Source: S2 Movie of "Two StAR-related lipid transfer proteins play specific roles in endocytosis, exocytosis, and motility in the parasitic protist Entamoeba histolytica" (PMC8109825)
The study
The authors examine two START-domain lipid transfer proteins, EhLTP1 and EhLTP3, in the parasitic amoeba Entamoeba histolytica. They silence or overexpress each one, test uptake, secretion, movement and host-cell killing, and film GFP-tagged versions in live amoebae.

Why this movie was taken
It is part of the live imaging of where each protein sits while amoebae feed on mammalian cells. Amoebae (trophozoites) expressing GFP-EhLTP1 (green) were mixed with live CHO cells stained with CellTracker Blue (blue). Live cells were given to study trogocytosis, the ingestion of pieces of a living cell by nibbling; separate movies use pre-killed CHO cells or the other protein. Imaged on a Zeiss LSM780 with a 63x oil objective at 35°C. Single panel, both colours merged, 512 by 512 pixels, 74 frames. No clock or scale bar is visible in the two frames checked, and the frame interval for this movie is not stated.

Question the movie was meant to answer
Where is GFP-EhLTP1 in the amoeba while it interacts with a live CHO cell, and does its distribution change over time?

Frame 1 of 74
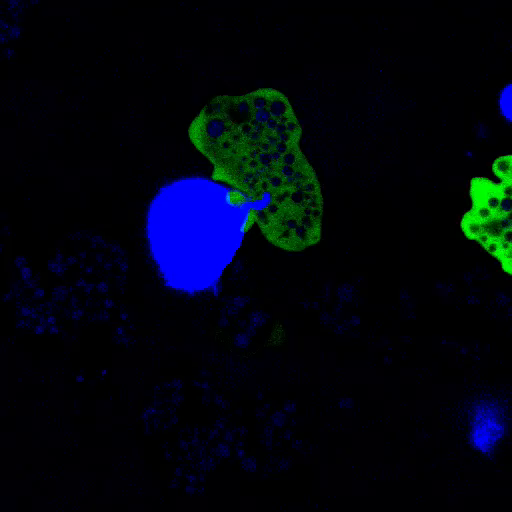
The amoeba is already nibbling: a thin, curved tongue of CHO cytoplasm, filled with CellTracker, reaches into the trophozoite while still joined to the rounded host cell. In work elsewhere, *E. histolytica* grips host cells largely through its Gal/GalNAc lectin, then uses phosphoinositide signalling and actin to draw in and close off bites, which become trogosomes [PMC8616307]; accumulated bites can kill the host [PMC5574710]. Each bite needs a membrane cup that extends, seals and matures. START-domain proteins carry lipids between membranes, so EhLTP1 could help supply or remodel that membrane, and the movie tests whether it gathers there and when.

GFP-EhLTP1 fills the cytoplasm and is excluded from the many round vacuoles, but it is brightest in the small vacuole-free lobes that grip the host on both sides of the neck, at about 2.4 times the vacuole-rich body. A clear edge away from the host reaches about 2.1 times, so thicker or organelle-poor cytoplasm could explain most of this. One lobe is wedged into the host, ringed by the tongue and a thinner strand of dye. No distinct rim outlines the ingested tongue. A neighbouring amoeba expresses more of the fusion. Weak CellTracker-channel signal in vacuoles, including clusters that probably belong to amoebae with little GFP, may be earlier meals, dye taken up from the medium, or autofluorescence.

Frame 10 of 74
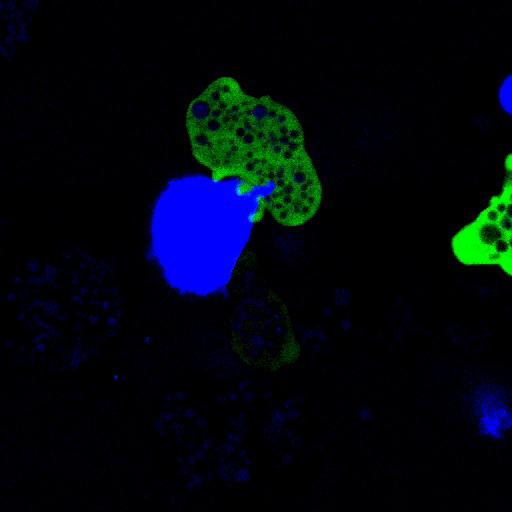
The trophozoite keeps hold of the same bite without severing it: the CHO tongue is still continuous with the host cell, now shorter and broader at its base, while the amoeba's body shifts and rounds up around it. The machinery is probably still pulling on and reshaping the cup, with closure not yet achieved.

GFP-EhLTP1 looks brighter at this contact, but so does the whole amoeba: its body signal rises by about half between frames 7 and 9, and the neighbouring amoeba brightens too, so a focus or detection change is more likely than recruitment. Relative to the body, the lobes flanking the neck actually fall from about 2.4 to 2.0 times. They remain the brightest part of the cell, ahead of a clear, non-feeding protrusion at the opposite end at about 1.7 times, and there is still no continuous rim around the tongue.

The high-expressing neighbour pushes out a rounded, bleb-like lobe that broadens into a leading front; vacuoles follow into its base, as expected if pressure-driven cytoplasm flows in. Its signal is too near saturation to judge enrichment. A dim GFP-positive amoeba also emerges below the CHO cell, extending toward it until it reaches the host's flank.

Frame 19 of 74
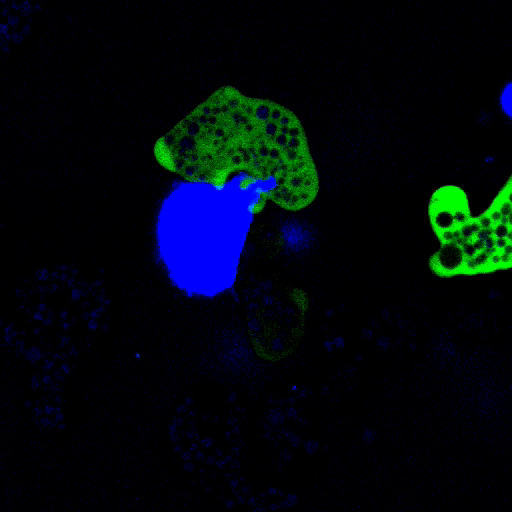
The trophozoite still holds the same unfinished bite: the CHO tongue remains joined to the host, with little inward progress, so scission seems stalled or slow. A second arm of host dye thickens as it arches over the innermost amoeba lobe, so host and amoeba are interlocked at the neck. The host stays filled with CellTracker, but its signal is at the display limit, so only a very large leak could show. Meanwhile the amoeba's body spreads across the top of the host and, late in the interval, pushes out a rounded lobe on the side away from the bite.

That new lobe weakens the case for feeding-specific recruitment. It is nearly vacuole-free and as rich in GFP-EhLTP1 as the flanking lobes at the neck, both about twice the body, although it is not engulfing anything. EhLTP1 may enrich in fresh protrusions generally, or clear cytoplasm may simply hold more soluble fusion protein; a free-GFP control would help distinguish these. The tongue still lacks a continuous rim.

The high-expressing neighbour first extends its front, then a side bleb swells and vacuoles enter it while the old front shrinks, probably as pressure-driven flow is redirected. The dim amoeba also shows a brighter lobe away from the host.

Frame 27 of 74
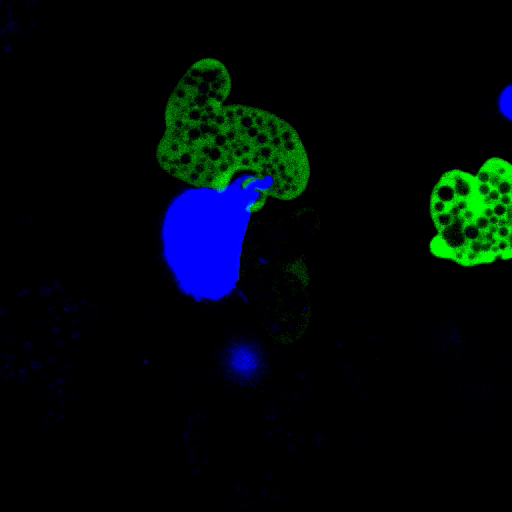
The trophozoite is spending this interval on movement, while its bite stays unresolved. The CHO tongue remains joined to the host, but the host's shoulder now tapers more toward the neck, perhaps because the amoeba is pulling on it as it shifts. Between the tongue and the second arm of host dye, the innermost amoeba lobe is thinning in this plane, either squeezed or withdrawing.

The bright side lobe fades into the body. A small new protrusion then starts on the upper surface and lengthens into a broad pseudopod. Vacuoles stream into it, and its GFP-EhLTP1 signal falls to about that of the cell body, so brightness in these free lobes is brief. The lobes flanking the neck stay about 2.1 times as bright as the body throughout, which modestly strengthens the case for sustained enrichment at the contact. They also remain vacuole-free, however, so trapped clear cytoplasm is still possible. No complete rim surrounds the tongue. The faint CellTracker-channel signal fades together in the vacuoles of this and the other amoebae, suggesting bleaching or a detection change rather than digestion.

In the high-expressing neighbour, two lobes converge, narrow the cleft between them to a small gap and close it. This could be fluid capture or simply lobes pressing together, since no new vacuole can be identified there. A fresh bleb then emerges elsewhere.

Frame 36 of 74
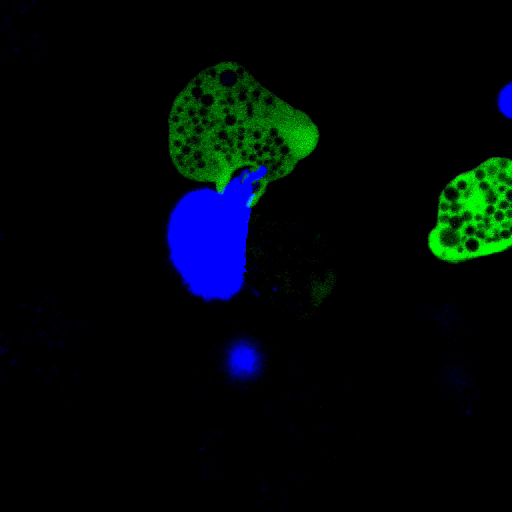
The trophozoite redirects its movement while staying attached to the unfinished bite. As its upper pseudopod merges back into the body, a vacuole-free zone opens in the notch beside it around frame 28. A round bleb breaks out from there at frame 31 and broadens into a blunt front as the old lobe beside it is absorbed. The sudden outbreak suggests local detachment or weakening of the cortex, followed by pressure-driven flow from cytoplasm already cleared of vacuoles.

GFP-EhLTP1 is bright in that clear zone before the bleb forms, matches the lobes at the neck at about twice the body by frame 31, then grades smoothly into the body. This again argues against feeding-specific recruitment, although vacuole-free cytoplasm could still explain it.

At the bite, the innermost lobe shrinks to a sliver between the tongue and the second arm of host dye, while the outer flanking lobe is drawn into a thin, still-bright strand whose tip clings to the host, probably tethered by adhesion as the body pulls away. The tongue remains joined and has no complete rim. The dim amoeba lies flat against the host's flank, but its brighter lobe is on the far side, again without visible ingestion there.

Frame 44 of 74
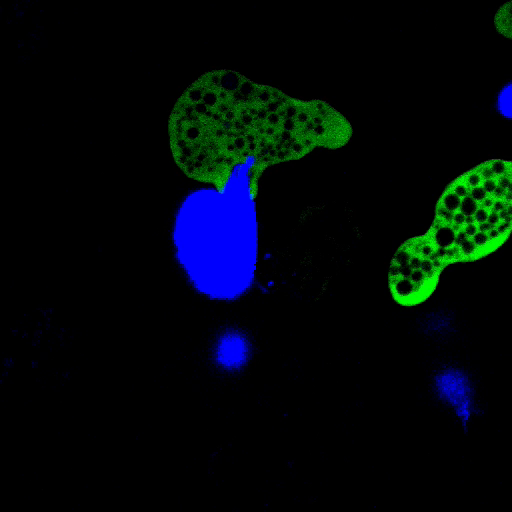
The trophozoite pushes its body away from the host but keeps hold of the bite. From the blunt flank front, a round bleb buds through a narrow base, lengthens, then broadens as vacuoles flow into its base, probably renewed pressure-driven flow through a locally weakened cortex. GFP-EhLTP1 dims in the whole amoeba from about frame 41, and the high-expressing neighbour dims with it, probably a focus or detection change. Allowing for that, the bleb's tip does not fade: it holds about 1.8 times the body through frame 44, when its outer part is still clear of vacuoles. Brightness here lasts as long as vacuoles are kept out, which fits clear cytoplasm at least as well as brief recruitment.

At the bite, the innermost amoeba lobe disappears from this plane and the second arm of host dye merges with the tongue, so the interlocked neck becomes a single straight-sided cone. The dark gap around it narrows, so the cup may fit more closely, but the tongue is still joined to the host. The flanking lobes persist at about twice the body signal, without a complete rim.

The high-expressing neighbour makes a vacuole-free bleb that swells quickly; vacuoles then squeeze through a waist into it. The dim amoeba loses its brighter lobe, perhaps by leaving the focal plane.

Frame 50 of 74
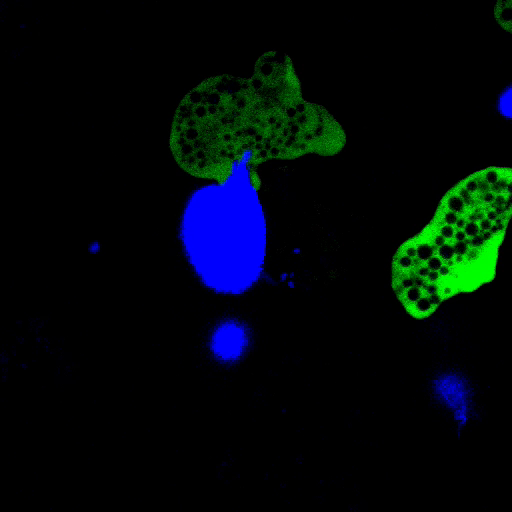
The trophozoite again moves away from its meal without finishing it. As the flank front stalls, a small bud appears on the upper surface around frame 46. It lengthens, and vacuoles enter it, leaving most of its GFP-EhLTP1 no brighter than the body. A brighter, clear zone then opens along the bud's side by frame 49. The stalled flank front meanwhile stays clear and holds about 1.8 times the body signal without growing, so brightness follows vacuole-free cytoplasm more closely than it follows active expansion.

At the bite, the CHO tongue is still joined to the host and has no complete rim. The outer flanking lobe thickens into a rounded knob, perhaps as tension on it eases, and at about 1.9 times the body it is little brighter than the stalled front.

The high-expressing neighbour swells a vacuole-free bleb from the concave side of its waist within about one frame. It broadens and fills the concavity while vacuoles enter the old tip. This bleb outshines other vacuole-poor cytoplasm in the same cell, so vacuole exclusion alone may not explain the brightness, though thickness or exclusion of smaller organelles could, and its signal is saturated.

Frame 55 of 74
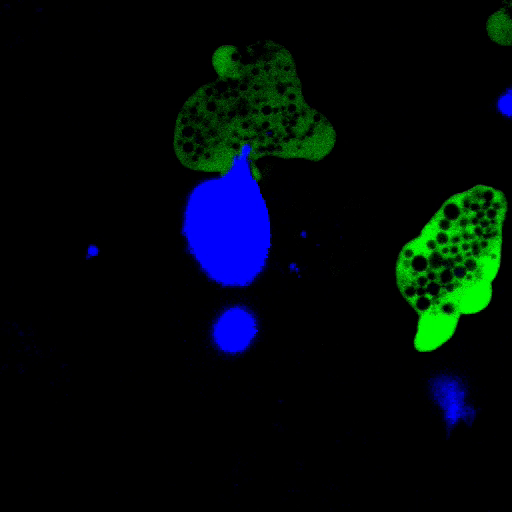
The trophozoite keeps putting its effort into movement while the bite stays open. Its upper bud widens as vacuoles crowd in, and the brighter clear zone along its side has faded by about frame 52. A new vacuole-free bleb then appears on the bud's opposite side at frame 54 and rounds up by frame 55. At about twice the body signal it is now the cell's brightest region for GFP-EhLTP1, although it touches no host. The older flank front, still partly clear, keeps about 1.5 times, so new and stalled clear zones both stand out and the newest stands out most.

At the contact, the outer knob thins back to a sliver and the flanking lobes fall to about 1.7 times the body. The CHO tongue is still joined to its host; its tip looks slightly beaded, perhaps from local squeezing, but no fragment has separated and no complete GFP-EhLTP1 rim is visible.

In the high-expressing neighbour, the clear zone spreads along the edge, bursts past the cell end at frame 52, lengthens, then slows by frame 54. Vacuoles stop at its base, possibly held back by remnants of the old cortex. A second bleb swells beside it at frame 55, suggesting that the flow has found another weak site.

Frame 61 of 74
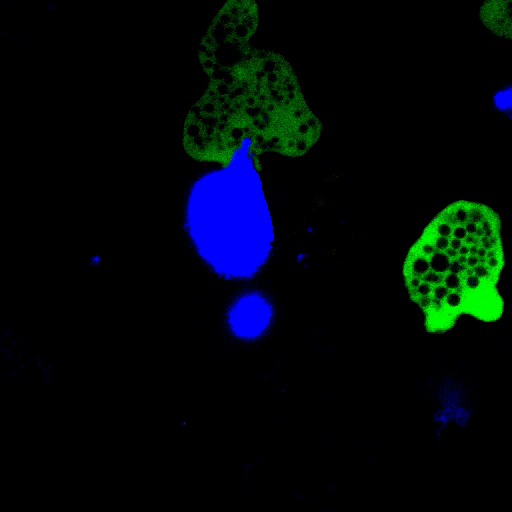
The trophozoite commits its flow to one pseudopod, still without severing the bite. The new bleb pauses through frame 57, then lengthens rapidly from frame 58 as vacuoles pour in behind a bright cap. The older upper bud and flank front shrink, probably because their cytoplasm feeds it. By frame 61 the visible part of the pseudopod is full of vacuoles and its GFP-EhLTP1 is no brighter than the body. Moderately bright, vacuole-poor patches now lie inside the cell as well, favouring cytoplasmic crowding over recruitment to the protruding membrane.

The CHO cell shifts slightly in the direction the amoeba advances, as if towed by the neck, though drift could contribute. Its tongue remains joined, and the outer sliver still carries GFP-EhLTP1 without completing a rim.

In the high-expressing neighbour, the longer bleb retracts while the side bleb enlarges, suggesting redirected flow. The retracting lobe stays bright and largely vacuole-free, so brightness need not mark active expansion, although saturation limits this comparison.

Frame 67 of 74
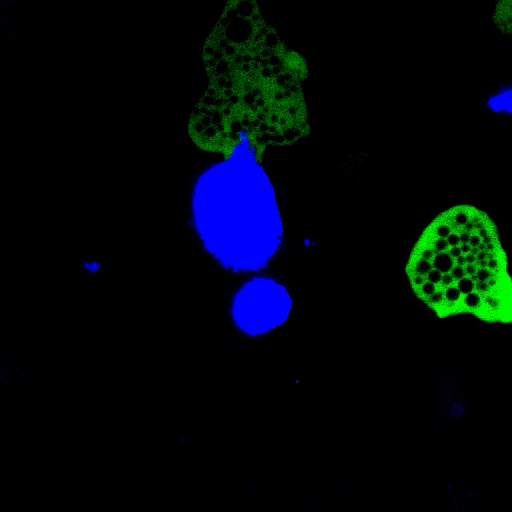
The trophozoite consolidates its advance and then opens a new outlet for flow, with the bite still unsevered. The notch between pseudopod and body fills in until the two form one tapered cell, and a small bleb appears on that flank around frame 66. It touches no host, yet by frame 67 it is nearly vacuole-free and about 1.7 times as bright as the body in GFP-EhLTP1, close to the inner lobe still pressed against the neck at about 1.8 times. Feeding contact and free bleb again look alike.

At the bite, the CHO tongue is still joined to the host. Its tip dims noticeably at frame 67, perhaps through thinning or leaving focus, but no fragment has separated. The host shifts a little further toward the amoeba, consistent with towing. The outer flanking strand is no brighter than vacuole-poor body cytoplasm, and no rim closes around the tongue.

The high-expressing neighbour commits to one front: one lobe retracts while a new bulge emerges from the other around frame 63 and spreads outward. That bulge starts dimmer than its parent lobe, so newness alone does not guarantee brightness; a thin optical slice could contribute.

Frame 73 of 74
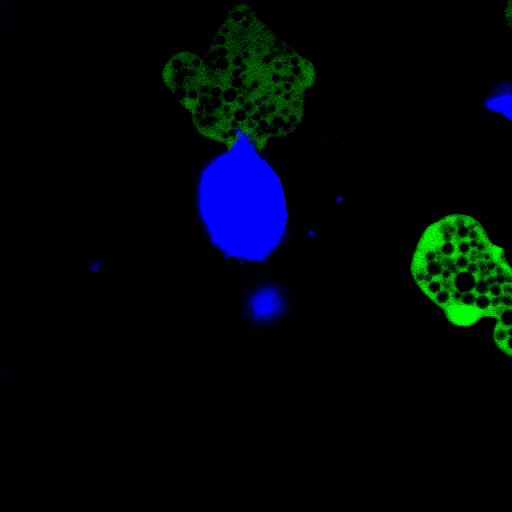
The trophozoite drops its old front and opens another outlet, ending the interval with the bite still unsevered. The upper pseudopod shortens while the flank bleb from frame 66 merely broadens into a stub. A new bleb breaks out on the opposite flank around frame 71, is clear at frame 72, and is packed with vacuoles by frame 73. GFP-EhLTP1 then stays brighter only in a thin cap at its tip, as on the older stub, matching dilution by incoming vacuoles.

The host moves further toward the amoeba, consistent with towing. Its tongue shortens into a cone capped by a small, dimmer knob, joined through a narrow waist. This could be an early step toward pinching off a bite, or the tip slipping out of focus; dye is still continuous across the waist. The flanking lobes persist without forming a rim. The smaller CHO body below blurs as it dims, suggesting it leaves focus rather than loses dye.

In the high-expressing neighbour, a bleb appears by frame 69, then barely grows yet stays bright and vacuole-free, while vacuoles fill the formerly bright front. This favours clear cytoplasm over active expansion as the source of brightness, though weak membrane recruitment remains possible.

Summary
*E. histolytica* feeds on living cells by pulling in host cytoplasm and closing off bites, using phosphoinositide signalling and actin [PMC8616307]. Here the trophozoite already holds a CHO tongue at frame 1 and never visibly severs it through frame 73. At first an amoeba lobe is wedged between the tongue and a second arm of host; that lobe thins and is gone from the plane by about frame 44, leaving one cone. By frames 69–73 the cone carries a small, dim knob on a narrow waist, still continuous. The host stays filled with CellTracker, but its signal is saturated, so modest leakage could not be seen.

The amoeba meanwhile keeps moving, with an upper pseudopod near frame 27, flank blebs around frames 31–44, a long pseudopod by frame 61 and new side blebs by frame 73. Many fronts start as clear blebs that vacuoles then enter, probably by pressure-driven flow. From frame 44 to 73 the host shifts toward the amoeba by about 0.4 of its own diameter, probably towed. Without a frame interval, no rates can be given.

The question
The movie answers this partly. GFP-EhLTP1 fills the cytoplasm, is excluded from vacuole interiors, and is brighter in the vacuole-free lobes gripping the neck: about 2.4 times the body at frame 1, near 2 through frame 46, and about 1.7–1.8 after frame 55. Cell-wide brightness steps at frames 7–9 and 41–46 are probably focus or detection changes. No continuous rim encloses the tongue, although a lining only a tenth brighter, as I measure for EhLTP3 in its trogocytosis film, would be hard to exclude.

The distribution does change: new free blebs reach about the same brightness (frames 19, 31, 55) and lose it as vacuoles enter, while a front that stays clear keeps it even when stalled (frames 44–55). Because these blebs touch no host, the brightness is not specific to feeding. In the study's free-GFP control film, clear fronts are also brighter, about 1.5 times the body, similar to EhLTP1 without prey (about 1.4) and less than here (about 1.7, measured the same way). Vacuole exclusion therefore explains much of it; the excess here could be recruitment, denser vacuole packing or different imaging. With no bite completed, closure and trogosome stages remain unanswered.

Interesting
1. A bite can stay open while the amoeba migrates, so gripping and scission may be separable steps. The persistence is clear; its cause is not. The late knob and waist may be a slow start to scission. Three-dimensional imaging with actin and PI(3)P reporters, with or without myosin inhibition, could test whether closure stalls.

2. The host is probably towed. Moderate confidence: a CHO cell at the field edge barely moves from frame 44 to 73 and a dye speck on the other side moves the opposite way, arguing against stage drift. But the smaller CHO body moves even further than the host, and a dim amoeba had lain along the host's flank, so local flow, pushing or a hidden attachment remains possible. Traction force imaging, laser cutting of the tongue and tracer beads would distinguish these.

3. Vacuoles often lag at bleb bases, and some of the neighbour's blebs stay bright and clear (frame 73). Remnant cortex may act as a sieve, retaining organelles while soluble protein passes. The lag is clear; the sieve is a guess. Imaging cortical actin and a vacuole membrane marker alongside free red protein in the same cell would test it, and a ratio of GFP-EhLTP1 to that protein would expose true recruitment.

